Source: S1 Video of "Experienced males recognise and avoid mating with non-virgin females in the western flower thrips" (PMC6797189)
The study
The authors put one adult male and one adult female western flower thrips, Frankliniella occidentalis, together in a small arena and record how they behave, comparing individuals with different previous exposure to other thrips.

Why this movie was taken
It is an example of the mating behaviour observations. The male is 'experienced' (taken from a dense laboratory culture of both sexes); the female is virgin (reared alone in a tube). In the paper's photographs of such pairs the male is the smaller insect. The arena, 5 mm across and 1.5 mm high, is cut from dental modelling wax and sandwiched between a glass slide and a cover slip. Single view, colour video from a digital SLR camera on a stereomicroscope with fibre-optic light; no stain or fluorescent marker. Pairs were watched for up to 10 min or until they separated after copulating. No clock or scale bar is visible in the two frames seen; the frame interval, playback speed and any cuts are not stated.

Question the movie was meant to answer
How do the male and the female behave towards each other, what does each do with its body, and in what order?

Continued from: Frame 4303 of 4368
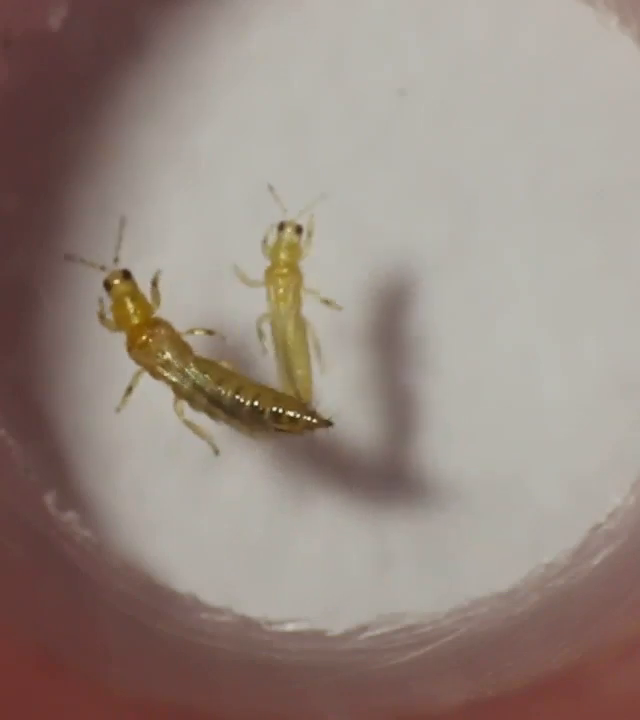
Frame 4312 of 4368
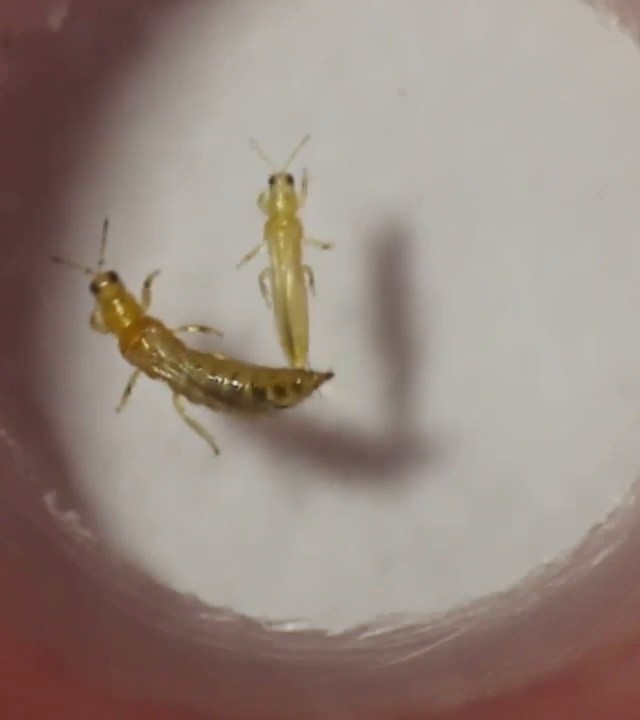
The male keeps walking away and tows the female's rear with him, so the pair is still coupled but under growing strain. Within a few frames he advances nearly a fifth of her body length, and her abdomen tip travels in the same direction by almost the same distance. Her planted middle and hind feet barely move, so her abdomen curves toward him instead of her whole body following. None of his legs reaches her, which leaves the rear as their only visible contact and makes joined genitalia much harder to doubt, although the junction is still covered.

Slightly more of his abdomen now shows beyond her flank, so it may be stretching or beginning to withdraw. Her abdomen also rolls further, as a pull on a link beneath it could cause. Her head and thorax shift slightly away from him, perhaps leaning against his pull. She could be bending actively, but the matched distances favour traction. He is probably trying to uncouple; release has not happened yet.

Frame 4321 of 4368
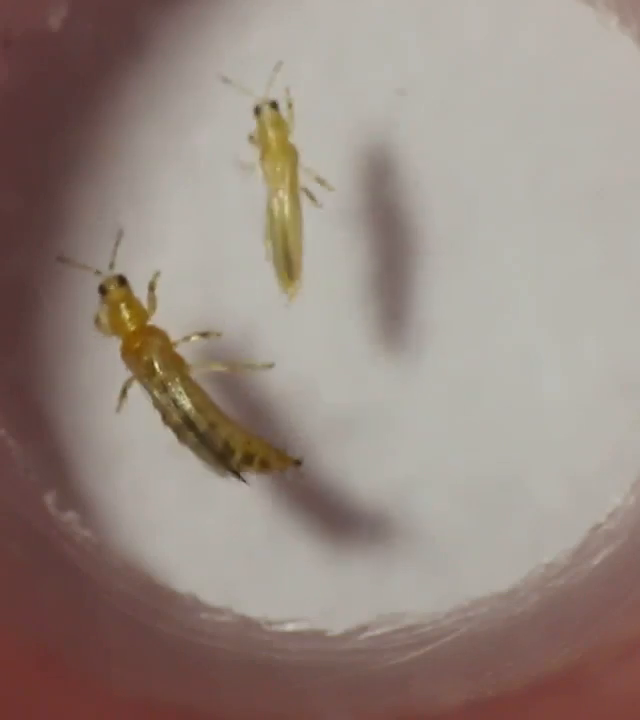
The male has broken free, so the pair uncouples while he is walking away. Within about five frames he advances a little over a quarter of the female's body length and his abdomen comes out from under hers, straight and fully visible to its tip. Her abdomen tip swings about a third of her body length the opposite way, leaving a wide gap between the two rears. Both then barely move.

Her tip recoils when the link goes, which supports the earlier reading that he was dragging it, with her abdomen under tension. Stretched cuticle and membranes, her own muscles, or both could power the return. Her head and far-side middle foot hardly shift, though her hind legs are repositioned and one now extends toward his side, probably for support.

Some bend and roll remain, with the near flank still exposed beside her wings. He appears to have driven the ending, but she could have loosened her hold; the release mechanism and any sperm transfer remain unseen.

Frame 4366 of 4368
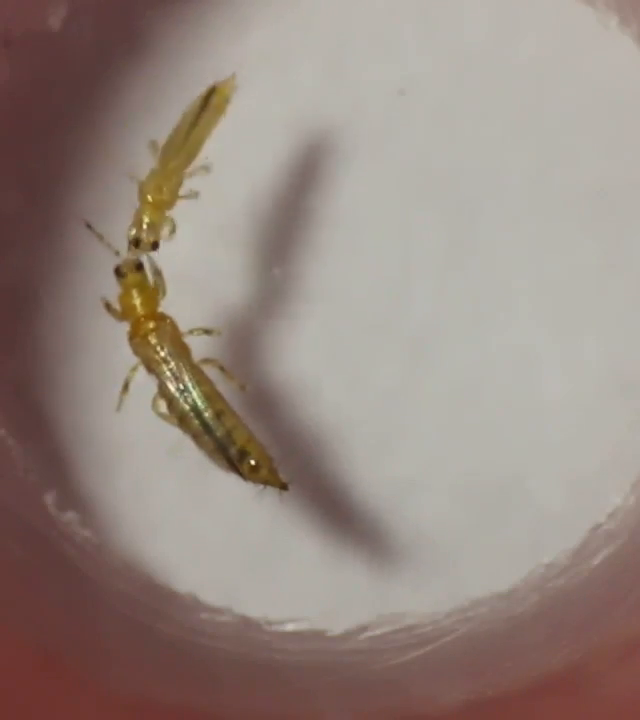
The male circles back to the female after uncoupling, and the two meet head to head. He first walks on to the wall, then turns through about 145 degrees along it and approaches her face. Her antenna reaches toward him and meets or nearly meets his before their heads come together, where both then almost stop. The antennae probably sample touch and cuticular compounds, but what either learns from this is unknown.

The wall may simply have redirected him, as it could have before his first approach across her head, or her odour may have drawn him. Either way, walking off to uncouple did not mean leaving her.

She stays in place, and her abdomen loses the remaining bend and roll more gradually than it first recoiled, so muscles probably finish restoring her posture. Her hind legs draw in. She neither flees nor raises her abdomen clearly, but he has not remounted, so renewed courtship is unproven as the recording ends.

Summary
Mating here depends on the male's contact behaviour, abdominal alignment and a link strong enough to survive the female's movements. No timing is stated, so times are frame numbers. By frame 136 the male had climbed onto the virgin female's head and back, facing her tail. By 145 she had bent her abdomen toward his side and he stood beside her. He remounted, reversed and by about 161 had curved his abdomen beneath hers, the probable start of copulation. He then stroked her flank with a middle leg and probed her with his antennae in bouts, often at first and rarely after about 2,100. Her feet stayed mostly planted until about 1,600; then she increasingly stepped, pivoted and rocked, and later walked (to 4213). His rear followed hers even when his forebody did not, as expected of joined genitalia. Around 4303–4312 he walked away, dragging her abdomen, and by 4321 he was free. By 4366 they met head to head. The posture lasted roughly 4,150 of 4,368 frames. The junction stayed hidden and sperm transfer was not visible.

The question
The movie answers this largely, but partly by inference. The male approaches and mounts reversed (136), loses the mount (145), climbs back, turns and tucks his abdomen under hers (by about 161), strokes and antennates while holding on, pulls free (4303–4321), then returns to her head (4366). The female stays put when mounted, bends her abdomen (145), sways its tip slightly, then keeps her feet mostly planted, later steers the coupled pair (1675–4213), and touches or nearly touches antennae with him afterward. She shows no clear abdominal flicking. The order is clear; genital coupling is inferred, best supported by the towing at 4312 and release at 4321. Whether her bend and rocking mean acceptance or resistance is unresolved. One pair cannot show an effect of experience.

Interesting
1. The male tows the female's abdomen, which recoils on release (4303–4321). Bean flower thrips males end copulation in the same way, walking off and pulling until the abdomens part (PMC8282879). This suggests a mechanical genital lock that stores tension. Confidence in traction is high, in a lock moderate. Flash-freezing coupled pairs for micro-CT, and filming from below, would test it.

2. The male's stroking fades while the female becomes more active (from about 1,600). Stroking might calm her or apply a chemical that deters later males, as has been proposed (PMC8282879); her activity could also be restlessness, mild resistance, or a response to progress in sperm transfer. Confidence in both changes is fairly high, in any link or cause low. Removing the male's middle legs, and interrupting pairs before and after activity rises to count sperm in the spermatheca, would separate these.

3. The male returns to the female's head after uncoupling (4366). Onion thrips pairs also usually stay close and soon interact again (PMC8945011). This could be recontact, assessment of her chemical state, or simply the wall redirecting him. Confidence in a social function is low. Larger arenas, longer recordings, and offering males mated, virgin or solvent-washed females would separate these.

